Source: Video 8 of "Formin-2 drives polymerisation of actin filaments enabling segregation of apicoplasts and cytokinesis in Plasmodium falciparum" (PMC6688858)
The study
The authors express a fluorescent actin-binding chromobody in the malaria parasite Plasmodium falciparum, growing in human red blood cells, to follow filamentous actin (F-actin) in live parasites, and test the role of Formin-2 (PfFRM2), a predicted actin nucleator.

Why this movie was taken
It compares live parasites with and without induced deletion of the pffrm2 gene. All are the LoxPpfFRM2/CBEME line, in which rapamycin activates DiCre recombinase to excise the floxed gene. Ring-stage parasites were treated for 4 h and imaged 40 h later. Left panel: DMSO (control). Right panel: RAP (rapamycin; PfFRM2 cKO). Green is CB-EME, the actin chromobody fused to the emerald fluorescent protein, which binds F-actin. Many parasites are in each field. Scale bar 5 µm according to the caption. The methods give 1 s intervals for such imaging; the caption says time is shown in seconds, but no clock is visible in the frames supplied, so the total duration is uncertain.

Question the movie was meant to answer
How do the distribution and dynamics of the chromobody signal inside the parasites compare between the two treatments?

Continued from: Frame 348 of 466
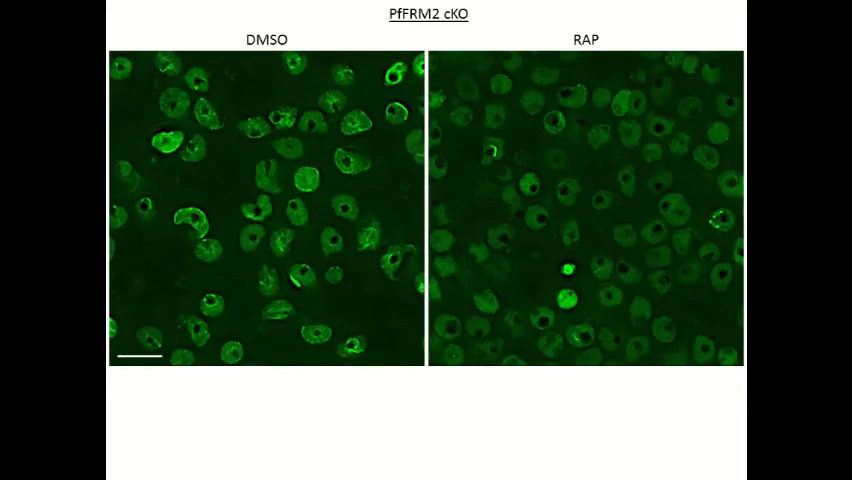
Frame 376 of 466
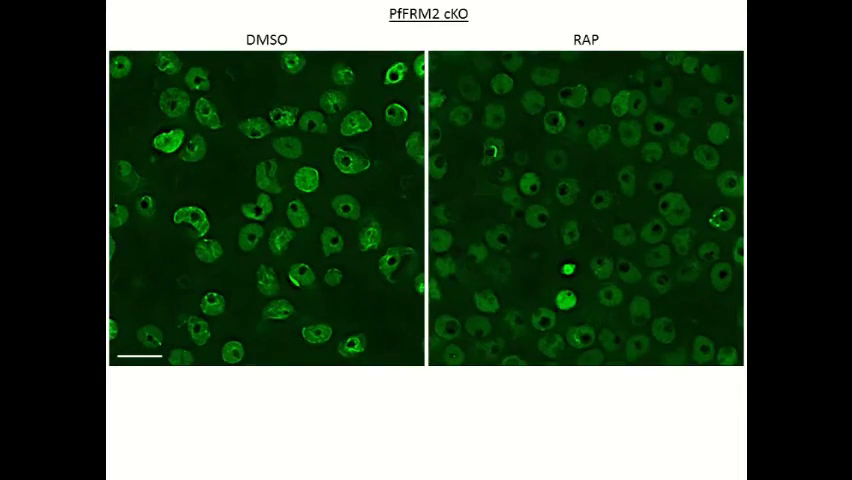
The residual F-actin in the RAP parasite keeps its new form: four bright foci stay at the ends of the former bars, with faint strokes still joining each pair. There is neither further breakdown nor rebuilding, so the bars were probably not severed into wandering fragments; condensation at their ends, or bundles held at a tilt, fits better. The hook in the other parasite persists and most RAP parasites stay diffuse, so no mesh follows.

In the DMSO parasites, remodelling remains local. The mesh-filled parasite shifts the slant of its brightest strand, but its vacuole is now hard to see and its body stands more upright than at the start, so turning probably accounts for part of this. The drawn-out parasite keeps a chromobody-lined extension on one side and a finer tail below. The bright square parasite keeps its angular corner, so its squaring is not simply a flicker. The peripheral bar is nearly unchanged and holds its site, as expected of a cortical anchor.

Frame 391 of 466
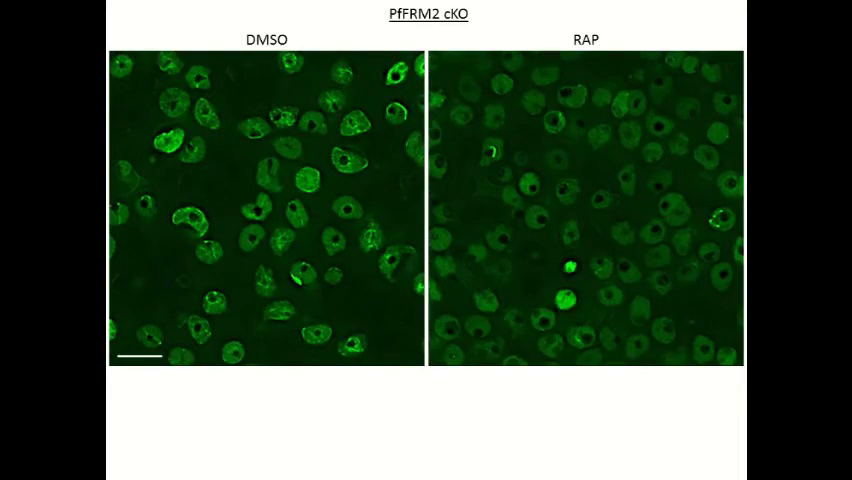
The DMSO parasites keep reshaping their F-actin locally. The brush-like parasite no longer shows the bundle that swept from its lower edge; its filaments now lie mainly along the body and reach past its upper end. The bundle could have been withdrawn or disassembled, or the parasite could have turned so that it left the focal plane. The drawn-out parasite's lower tail shortens while its broader chromobody-lined extension persists.

The mesh-filled parasite shows its vacuole more clearly again among the strands, as a small turn would allow, and the bright square parasite keeps its angular outline. The peripheral structure thickens slightly at the same site, consistent with its cortical anchor.

In the RAP parasites, the hook barely changes and the four residual foci keep their places at the ends of the former bars. Most others remain diffuse, so residual F-actin still does not expand into a network.

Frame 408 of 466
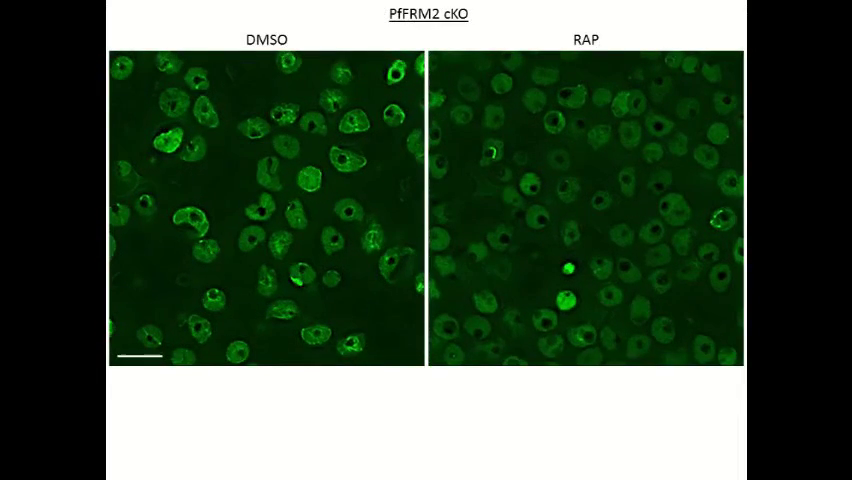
The DMSO parasites keep redistributing F-actin locally, with no net gain or loss of structure. The peripheral structure shortens into a broader, blunter patch at the same edge, again suggesting a sheet or bundle array anchored at the cortex whose form or viewing angle varies. A round parasite near the upper edge of the group exchanges its mostly one-sided bright arc for a more uneven rim with brighter knots. Cortical filaments may have been redistributed or turned over there, though rolling could look similar. The small parasite below the centre becomes more angular, with a pointed upper end, while the crescent keeps its rim and the drawn-out parasite keeps its broad extension.

In the RAP parasite with residual foci, the four spots and the faint strokes joining them keep their arrangement beside the vacuole. The hook persists in the other parasite. Most RAP parasites stay diffuse, so the residual structures still do not rebuild a network.

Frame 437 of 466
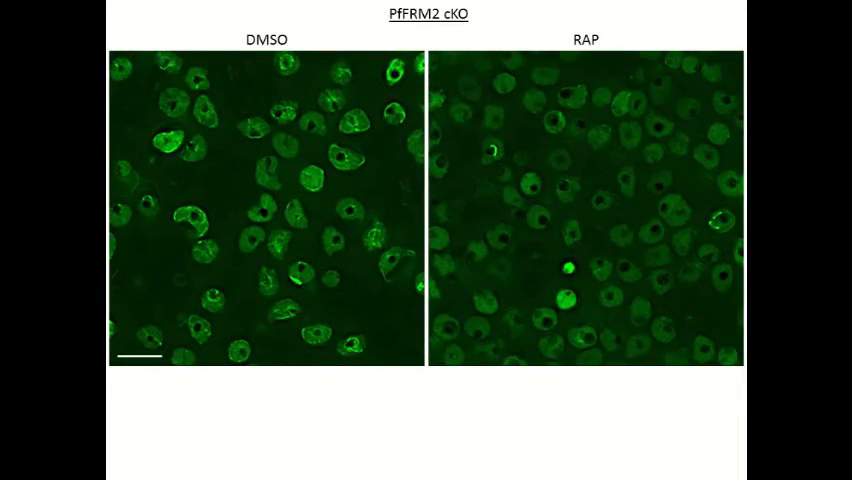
The DMSO parasites keep remodelling F-actin at the cell edge, and the drawn-out parasite again carries a distinct, chromobody-lined tail below its body, where it had shortened. A tail that sharpens again at the same place fits repeated cortical extension and withdrawal, or a lasting process swinging through focus, better than permanent disassembly. The peripheral wedge flattens from a blunt patch into a thinner band along the same edge, again holding its site. The small parasite below the centre becomes smoother and more pointed, with less distinct bright signal near its vacuole, while the crescent keeps its form and rim.

In the RAP parasite with residual foci, the four spots remain at the ends of the former bars, with no sign of net assembly or dispersal. The hook persists beside its vacuole and most RAP parasites stay diffuse, so the network difference between treatments holds.

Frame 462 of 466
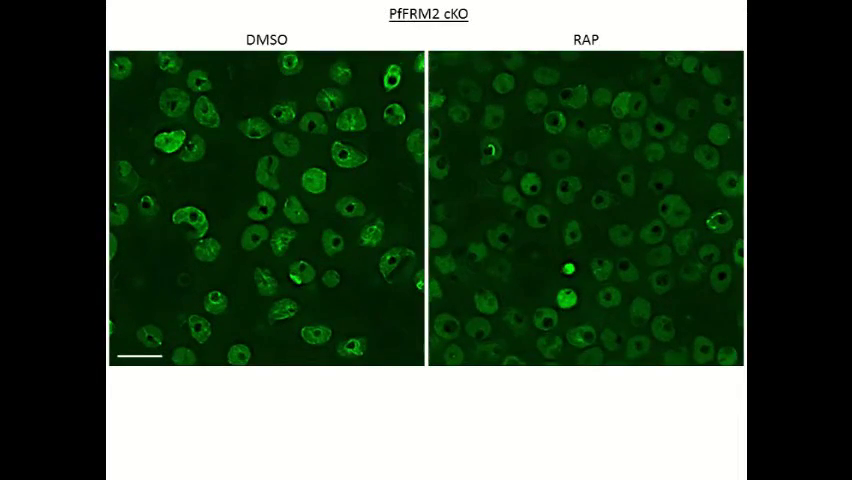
The DMSO parasites end the sequence still remodelling F-actin within a persisting network. Their probe has dimmed by about a third since the start, probably through bleaching, yet the strands and rims still stand out from the cytosol. The mesh-filled parasite now spreads strands across its upper part above a brighter knot and its body is shorter, through rearrangement or further turning. The flattened peripheral band thickens back into a wedge at the same edge, further support for a cortical anchor. The drawn-out parasite broadens until its tail and side extension look like two edges of one chromobody-lined body. The tail may therefore have been the margin of a thin flap turning through focus, rather than a separate process that repeatedly grew and withdrew, as I suggested.

In the RAP parasites, the hook persists and the four foci hold their arrangement beside the vacuole. Most others remain diffuse to the end. The lasting contrast fits PfFRM2 being needed for most of the visible network, with residual F-actin reflecting another nucleator or incomplete excision.

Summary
*P. falciparum* parasites growing inside red cells keep a labile F-actin network, which the chromobody shows as strands, vacuole rims and cortical arcs above a haze of unbound probe. In the DMSO parasites this network is present from frame 1 and is reorganised to the end without net growth or collapse. Fine strands change between held images, while several cortical structures keep their sites. One parasite's bright bar broadens to nearly three times its width at constant length (by 122), narrows to a thin bar again (287 to 318) and ends as a wedge (452 to 466). Fine tails come and go over many images: the brush-like parasite's lower bundle appears near 61 and is gone by 377. The crescent mostly turns, by about 40 degrees with its dimensions nearly unchanged. Most RAP parasites stay diffuse. One keeps a hook throughout; another's angled bars become four foci at their ends at 348 and hold that arrangement to the end; a third changes a clump beside its vacuole into a rod (by 182). The movie holds 31 images for about 15 frames each, the same holding time as two clocked movies of the study with 1 s per image, so it probably spans about 30 s.

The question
The movie answers clearly on distribution and partly on dynamics. F-actin networks, arcs and rims occur in many DMSO parasites, whereas most RAP parasites hold diffuse probe around a dark vacuole (frames 1, 228 and 462). With one fixed cut-off, 22 of 33 measurable DMSO parasites and 7 of 46 RAP parasites have strongly uneven cytosolic signal. After alignment and scaling to each parasite's own brightness, the cytosolic pattern changes by about 9% per image in DMSO and 5% in RAP. An even haze is also what cytochalasin D or loss of actin-1 gives in other movies of the study. PfFRM2 therefore appears necessary for most of the visible network. The movie cannot separate filament turnover from bundle movement or parasite rotation. It shows one field per treatment and excision is not verified cell by cell. RAP parasites are dimmer from the start, so weak filaments could be missed. Probe also fades by about a third in DMSO and a sixth in RAP, probably by bleaching, which cannot explain a difference already present in frame 1.

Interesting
1. One DMSO parasite keeps a bright F-actin patch at a single edge while its width rises and falls at nearly constant length (1, 122, 318, 408). A flat, cortically anchored sheet or bundle array that slowly tilts would do this. I am sure of its persistence, but less sure of the tilting. Fast volumetric imaging with a membrane marker would separate turning from remodelling, and photobleaching would measure subunit exchange.

2. Outlines change in both treatments by similar amounts: aligned first and last outlines overlap by about 81% in DMSO and 83% in RAP. Parasite shape therefore may not depend much on the PfFRM2 network, and lobed parasites keep their lobes under cytochalasin D in another movie of the study. Fine actin-lined tails are the more likely actin-dependent feature. My confidence is moderate, since dim outlines and rolling blur the measure. Tracking shape in three dimensions with a membrane marker, with and without cytochalasin D, would test it.

3. A few RAP parasites carry bright hooks, bars or foci without a surrounding mesh. These may be cells that escaped excision, products of another nucleator, or probe-stabilised filaments. Formin-1 is a candidate, but it is reported late, at the merozoite apex (PMC10439200). With the same method in *pfact1*, about 98% of parasites were excised (PMC5557482), so a few escapers would be expected. I am sure the structures exist, but not of their origin. Single-cell detection of PfFRM2 or the excised locus, a second formin deletion and varied probe expression would distinguish these.

